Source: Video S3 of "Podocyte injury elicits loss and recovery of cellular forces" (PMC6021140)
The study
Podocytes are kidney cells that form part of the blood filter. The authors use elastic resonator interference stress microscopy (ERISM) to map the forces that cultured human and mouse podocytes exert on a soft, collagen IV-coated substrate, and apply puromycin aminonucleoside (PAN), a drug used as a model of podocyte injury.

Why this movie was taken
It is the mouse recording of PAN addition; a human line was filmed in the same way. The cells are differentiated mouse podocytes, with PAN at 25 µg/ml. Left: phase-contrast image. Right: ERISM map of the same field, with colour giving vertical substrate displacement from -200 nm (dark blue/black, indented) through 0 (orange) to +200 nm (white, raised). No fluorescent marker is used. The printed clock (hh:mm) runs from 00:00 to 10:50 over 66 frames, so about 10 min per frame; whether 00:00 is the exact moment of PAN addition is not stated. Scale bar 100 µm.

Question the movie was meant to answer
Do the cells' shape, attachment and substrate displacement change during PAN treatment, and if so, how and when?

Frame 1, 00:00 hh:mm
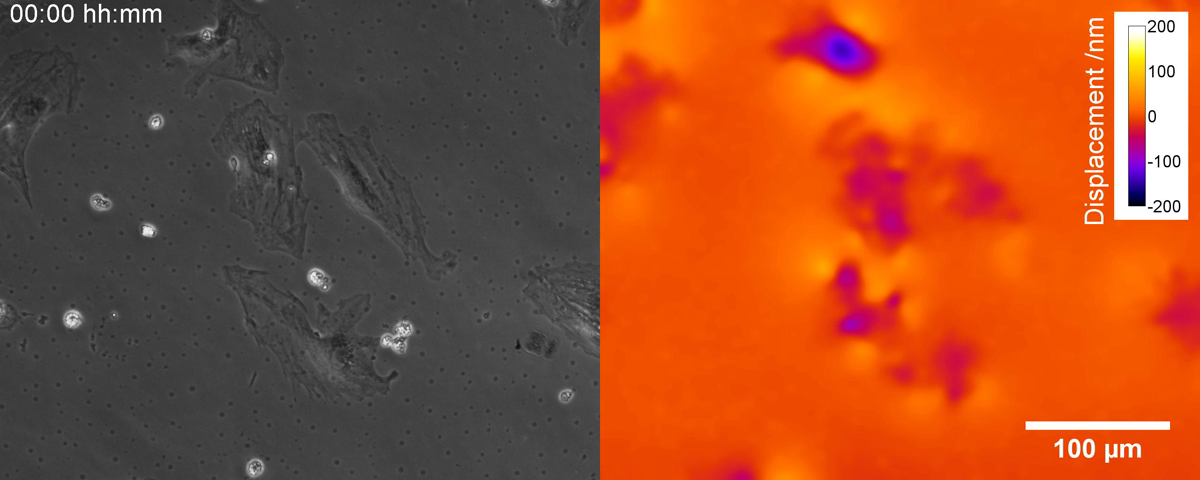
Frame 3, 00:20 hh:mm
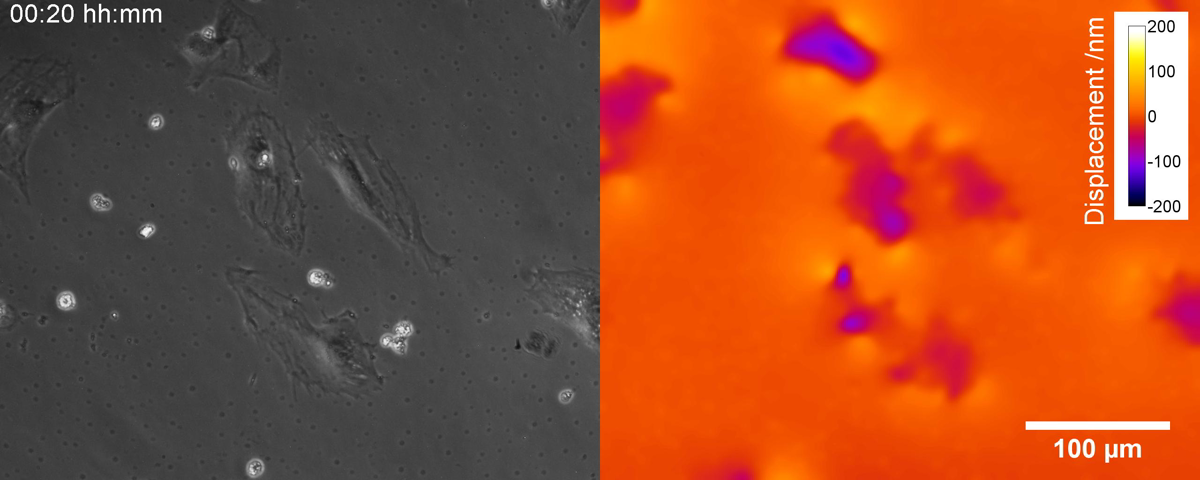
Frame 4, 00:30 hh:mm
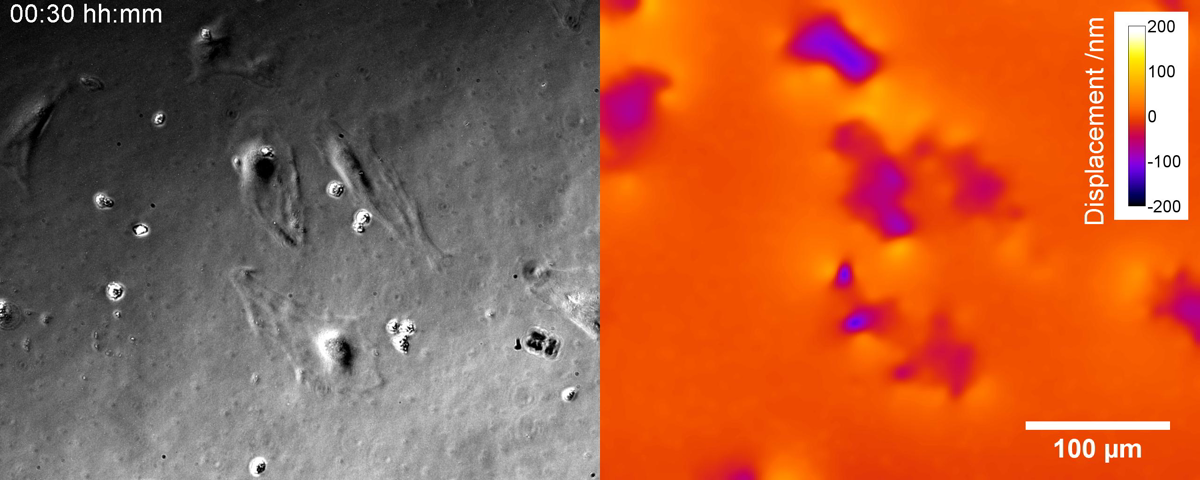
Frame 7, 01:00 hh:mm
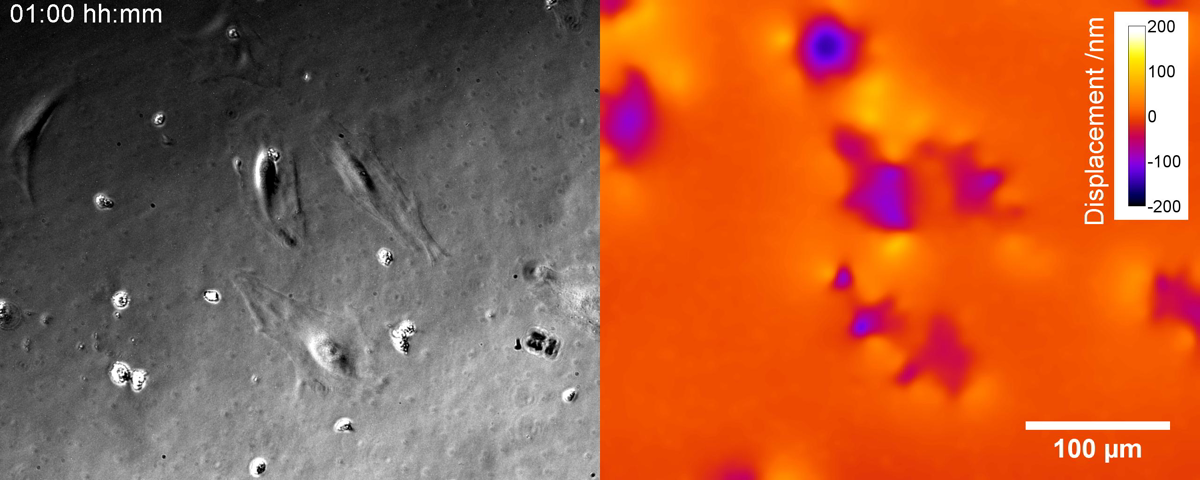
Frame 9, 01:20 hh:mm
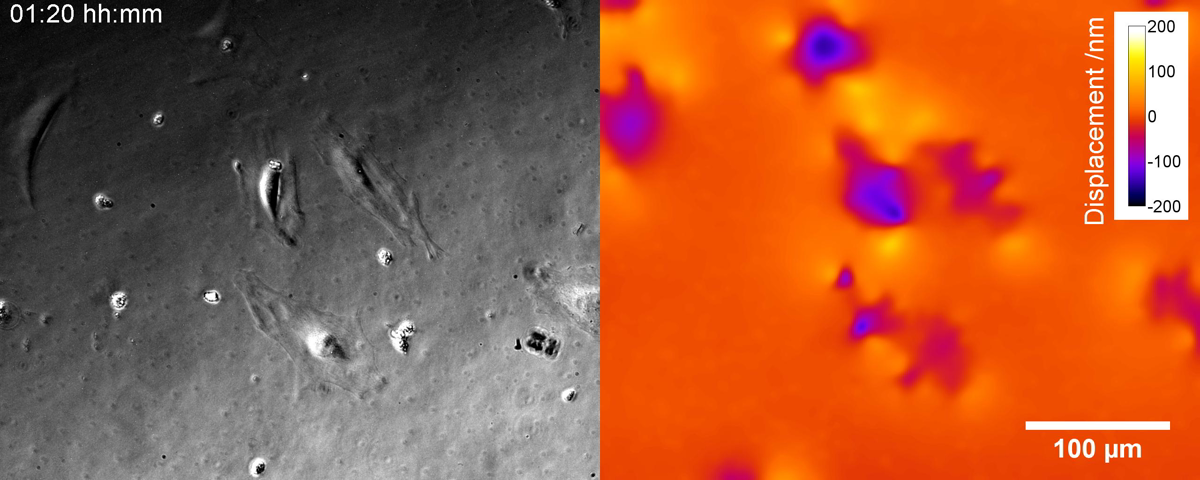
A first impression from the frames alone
Force rises and concentrates before it fails. Seen: margins draw in and scattered shallow pits merge into fewer, deeper ones, and by the notes' estimate the field's indented volume nearly doubles by 02:30. Simple toxicity or loss of contractility predicts a fall from the start. A contractile phase, for example from raised RhoA-myosin activity, could overload weakened adhesions (inference). Part of the rise begins before the optical jump at 00:30, so a response to handling or ordinary variation is a real alternative.

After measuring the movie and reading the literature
Drugged podocytes pull harder before losing grip
After addition of the injuring drug puromycin aminonucleoside, the summed pull of six mouse podocyte regions roughly doubles over two to three hours, clearly in three of them, before nearly all pull is lost, as the source paper already reports and plots.

The test that would settle the cause, adding medium without PAN, is not available: I found no vehicle-addition movie or trace. What follows concerns what is seen.

Podocytes grip the basement membrane by pulling through adhesions; here that pull appears as pits in a soft substrate. The first reader saw pits deepen before they vanished. Over the field they do: indented volume rises from 376 to 748 um3 by 02:30 and falls to 11 um3 by 10:50. The doubling survives three baselines, though its size depends on threshold (1.7 to 4.3 times).

The rise is uneven. Averaged over 01:30-03:00 against the first three frames, it is clear in 3 of 6 regions (1.7 to 2.6 times) and marginal in one (1.27); two (1.05, 1.13) sit within the oscillation the authors quote. After 00:30 only two regions more than double, and three gain about a tenth. The centre gives just over half of the gain and is clipped by the display, so its peak is a lower bound. Pits deepen, but merging is not a field-wide event: 11 pits become 9, and the area holding half the volume is no smaller at 02:30 than at the start.

The file has quirks: phase frames 2 and 3 are one picture with two clocks, and a one-level baseline step exaggerates the jump at 00:30. Neither creates the rise.

The one human PAN-addition movie repeats it, 1.9 times at 5 h after an early dip, then collapse. Washout movies start without force and do not test it.

The paper already says this. It reports an initial increase in mouse podocyte force 1 to 4 h after PAN (P = 0.04), citing this movie, and an up to twofold rise in the Discussion. Fig. S7b plots six mouse traces resembling the regions I measured; in Fig. 5B four of four human traces rise then fall.

The cause is untested. A transient contractile response to PAN is likeliest (about 70%), because it lasts hours and appears in mouse and human cells. Handling could contribute, since the rise begins within 20 min, and retraction may focus the same tension on fewer anchors. The proposed sequel, RhoA-driven overload of weakened adhesions, is unsupported: larger rises did not go with earlier loss (rho = +0.54, n = 6, p = 0.27), too few cells to refute it; cells stay attached after force is gone; and the opened PAN study of RhoA found inactivation, but at 48 h. Nephrin signalling can raise podocyte force within 30-90 min, a possible route (inference). Logged vehicle addition plus a ROCK or myosin inhibitor would decide.

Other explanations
1. Handling, medium exchange or temperature rather than PAN (about 20%). For: the rise starts within 20 min; three of six regions gain most of their rise by 00:30; no vehicle trace. Against: centre and right climb until about 2.5-3 h and the human cell until 5 h. In a later ERISM study, adding antibody to signalling-dead nephrin-Y3F mouse podocytes gave no significant rise, a different manipulation and so only indirect.
2. Ordinary fluctuation plus one or two dominant cells (about 9%). For: 2 of 6 regions are within oscillation and the centre gives just over half of the gain. Against: clear rises in three mouse regions and in the human traces.
3. Display or baseline artefact as the whole effect (about 1%). Saturation and the baseline step are real, but saturation hides rise and the raw rise is 2.1x.
4. Retraction geometry, as a contributor under any of these (not given a separate probability): the same tension on fewer anchors would deepen pits without more myosin activity. Indented volume is only a proxy for force, and fig. S7d shows area falling early in the plotted cells.

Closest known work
PMC6021140 (source; opened) is the nearest: the same rise and loss, in the same movie and cells, quantified. Left as new: only the observation that larger rises did not go with earlier loss in six regions, not significant.
PMC12159891 (opened): ERISM on mouse podocytes; nephrin clustering raises indented volume, peaking at 30-90 min (64.5% of 31 cells rise more than 20%). Same readout and a force rise; different trigger, and no collapse described in the passage read.
PMC3572151 (opened): PAN 30 ug/ml for 48 h inactivates RhoA and reduces stress fibres in human podocytes; fits late force loss, silent on the first hours.
PMC13559774 (search abstract only): paclitaxel-induced contraction through GEF-H1 and RhoA/ROCK in cancer cells.

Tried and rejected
Rise as baseline artefact: rejected (2.0-2.1x under raw, median and fine baselines). Rise as threshold artefact: rejected, though its size depends on threshold (1.7-4.3x). My own first claim that all six cells rise: narrowed, since it used single-frame peaks; on time averages it is clear in 3 of 6 and marginal in 1. Field-wide merging by 02:30: not supported (11 to 9 pits). Greater concentration by 02:30 as area holding half the volume: not supported (3143 to 3242 um2). Overload causing earlier failure: not supported. Net displaced volume as force measure: unusable, swings about -270 um3 with a one-level baseline step. Decoder and S1 scale-bar attempts that failed were redone.

